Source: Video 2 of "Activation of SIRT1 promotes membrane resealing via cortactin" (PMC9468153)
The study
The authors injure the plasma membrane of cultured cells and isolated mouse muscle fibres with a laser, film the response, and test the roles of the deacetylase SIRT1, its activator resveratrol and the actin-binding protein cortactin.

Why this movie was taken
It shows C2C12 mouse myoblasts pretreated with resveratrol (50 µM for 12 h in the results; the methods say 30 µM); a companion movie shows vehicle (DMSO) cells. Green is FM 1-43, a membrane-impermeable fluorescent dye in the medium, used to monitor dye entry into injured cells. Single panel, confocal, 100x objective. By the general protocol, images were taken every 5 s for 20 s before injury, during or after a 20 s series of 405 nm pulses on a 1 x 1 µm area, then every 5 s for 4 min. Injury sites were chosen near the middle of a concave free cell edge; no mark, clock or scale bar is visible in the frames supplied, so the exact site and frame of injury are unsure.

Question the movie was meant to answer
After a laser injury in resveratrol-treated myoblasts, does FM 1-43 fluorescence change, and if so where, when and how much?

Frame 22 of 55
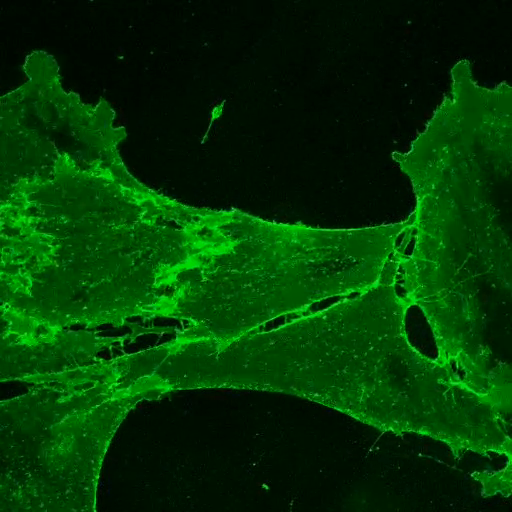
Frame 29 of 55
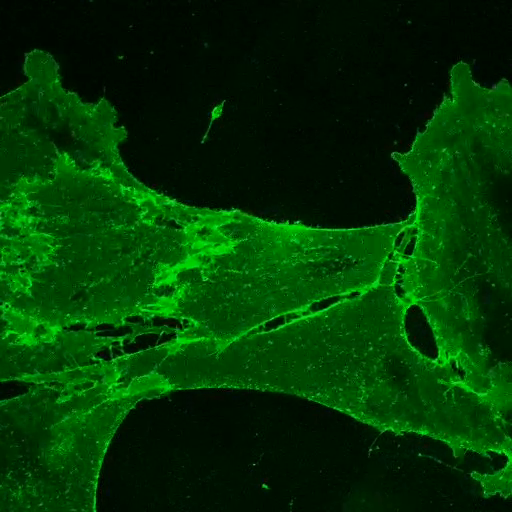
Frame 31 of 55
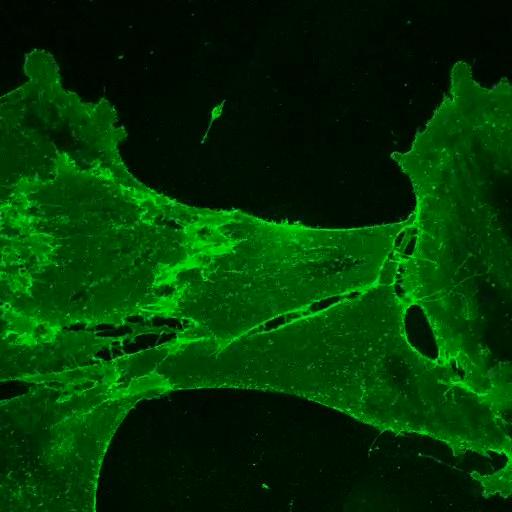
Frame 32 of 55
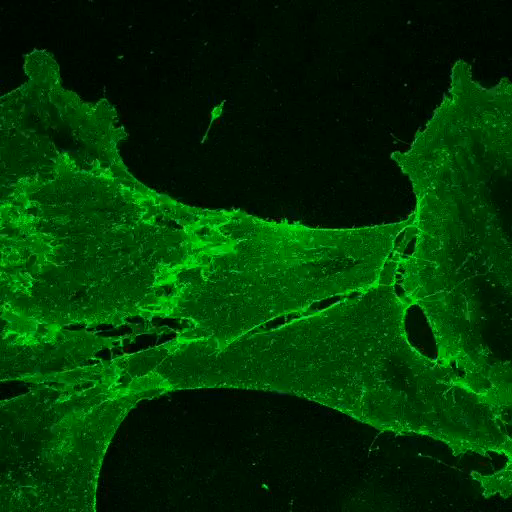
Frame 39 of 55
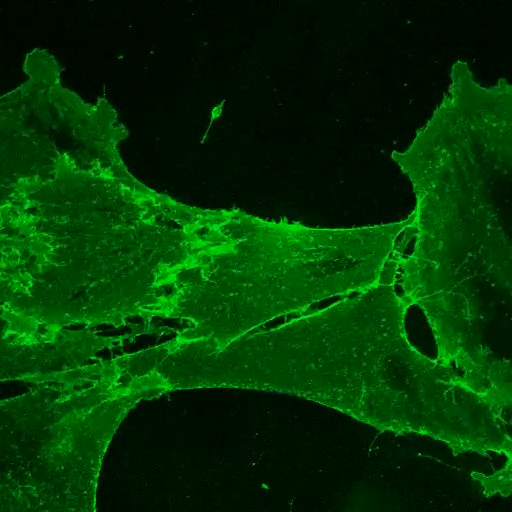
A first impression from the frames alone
A confined fringe of tufts grows over the wound after most dye has entered, then shrinks to stubs. Seen: this stretch is smooth in the first frames, bears tiny projections from about frames 16-22, carries clustered finger-like tufts by frames 29-39 and shorter stubs by frames 50-55. The arc toward the right-hand neighbour stays smooth. Earlier measurements put the dye near its plateau by frame 29, so the fringe keeps growing after entry has slowed. Known: repair in other cells involves local F-actin assembly and sometimes membrane shedding. Inference: this may be a post-closure phase of cortical regeneration in which excess membrane delivered by exocytosis is held on actin-based microvilli or filopodia and then folded back in. The background gives dye entry as the readout and does not mention protrusions.

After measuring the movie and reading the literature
Small finger-like bumps sprout at a healing wound
After a laser wound, the edge of one muscle cell grew a small patch of finger-like bumps over the wound that partly shrank again, probably an actin-based repair response that the source paper already notes in its text and a supplementary figure.

What cannot be tested comes first. No movie shows dye and actin together, none shows an unlasered edge treated as a control, and nothing measures exocytosis or endocytosis. The reader's idea of excess membrane stored on microvilli and folded back is therefore untested.

The observation itself holds in this one cell. Dye enters at the concave edge, on the edge marked X in Figure 1b. That stretch is smooth in frames 1-9 and later carries tufts. The core stays flat until about frame 15, rises to 4.9 px at frames 36-40 and falls to 3.6 px by the end. I then scaled the threshold to local brightness. Height shrank to 2-3.4 px, so brightening exaggerates it, but the rise and a fall of about one third remained.

Two details need narrowing. Growth begins about half-way through dye entry; only its peak meets the plateau. And the right-hand arc is not entirely smooth: a short stretch away from the wound protrudes 2-2.6 px late, without falling.

New wound-edge protrusions appear in 2 of 5 other movies. In Video 10, a resveratrol cell with actin-GFP, actin collects beneath the cut cortex and actin-positive ruffles rise over it. Their decline is clear only at the lowest threshold (17.6 to 7.6 px) and absent at the highest; an earlier trace showed none. Video 28 has a knob and a late loop that persists. Video 6 shows no clear fringe. Video 1, the DMSO cell, is too compressed late on to judge. With cytochalasin D, Video 12 stays smooth, as an actin structure predicts. These are single cells, so nothing can be said about a resveratrol effect.

The best explanation is local actin assembly pushing out small ruffles or tufts, about 75%. That the FM-stained tufts hold actin is inferred from other cells.

The source paper already reports the core finding: protrusions were 'frequently observed at the injury site', and Fig. S5 shows one following actin accumulation. None of the figures viewed, 1-4, 6, S1, S2 and S4, measures protrusion size or timing. A review describes related actin protrusions after wounding in HeLa and carcinoma cells at 8-15 min. What is left is a timing detail: an early rise and partial fall within minutes, seen in 2 of 4 resveratrol cells without cytochalasin D and timed against dye in one. It scores low.

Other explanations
(1) Dye brightening reveals existing projections: about 8%. For: tufts sit over the bright patch and absolute height is inflated by roughly 1.5-2.4 fold. Against: smooth edge in frames 1-9; brightness-scaled edge still rises and falls. (2) Ordinary edge motility coinciding with the wound: about 8%. For: x 353-368 on the same edge protrudes late without being lasered, and other filopodia move in the field. Against: core growth is earlier, higher at its peak and centred on the dye entry site. (3) Passive blebs or bulging after loss of cortex: about 7%. For: cortex is cut; Video 28 has a round loop. Against: spiky shape; smooth concave edge in the cytochalasin D cell. (4) Compression or drift: about 2%; drift is at most 0.9 px. (5) Apparent shrinkage from bleaching of thin tufts: cannot be excluded, though core dye falls only about 1-2% after its plateau. Shedding is compatible with the main explanation; no released vesicle was identified.

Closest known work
PMC9468153 (source, opened): same cell line and laser wound; an actin protrusion at the injury site after actin accumulation. Left over: partial subsidence and timing against dye. PMC8509258 (review, opened at passages): describes Mageswaran et al. 2019 (original not opened), F-actin filopodia-like protrusions 10-15 min after injury in HeLa acting as shedding scaffolds, and actin-rich ruffles after resealing leading to macropinocytosis 8-10 min after injury in breast carcinoma cells. Same: actin protrusions as membrane restructuring near the wound. Differs: here about 1-3 min by the stated frame interval, myoblasts, no shedding or macropinosome shown. PMC6636100 (opened by word search only): HeLa F-actin enrichment; no protrusion words matched. PMC11387490 (abstract only): septin/F-actin knobs and loops after injury.

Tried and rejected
A resveratrol effect on the fringe: dropped, since Rsv Video 6 lacks a clear one and the only DMSO movie opened is too compressed. First Video 10 edge trace (threshold 25, from frame 1) showed only recovery to baseline (0.8 px at most) and no decline, while the left flank sank to about -6 px; this went against a measured rise and fall there. Redone relative to the frame-4 gap, the fall is clear at threshold 15, weak at 25 and absent at 40. 'The arc to the right stays smooth': narrowed, because x 353-368 protrudes late. 'Grows after entry': narrowed to the peak. Dye plateau as proof of closure: not accepted.

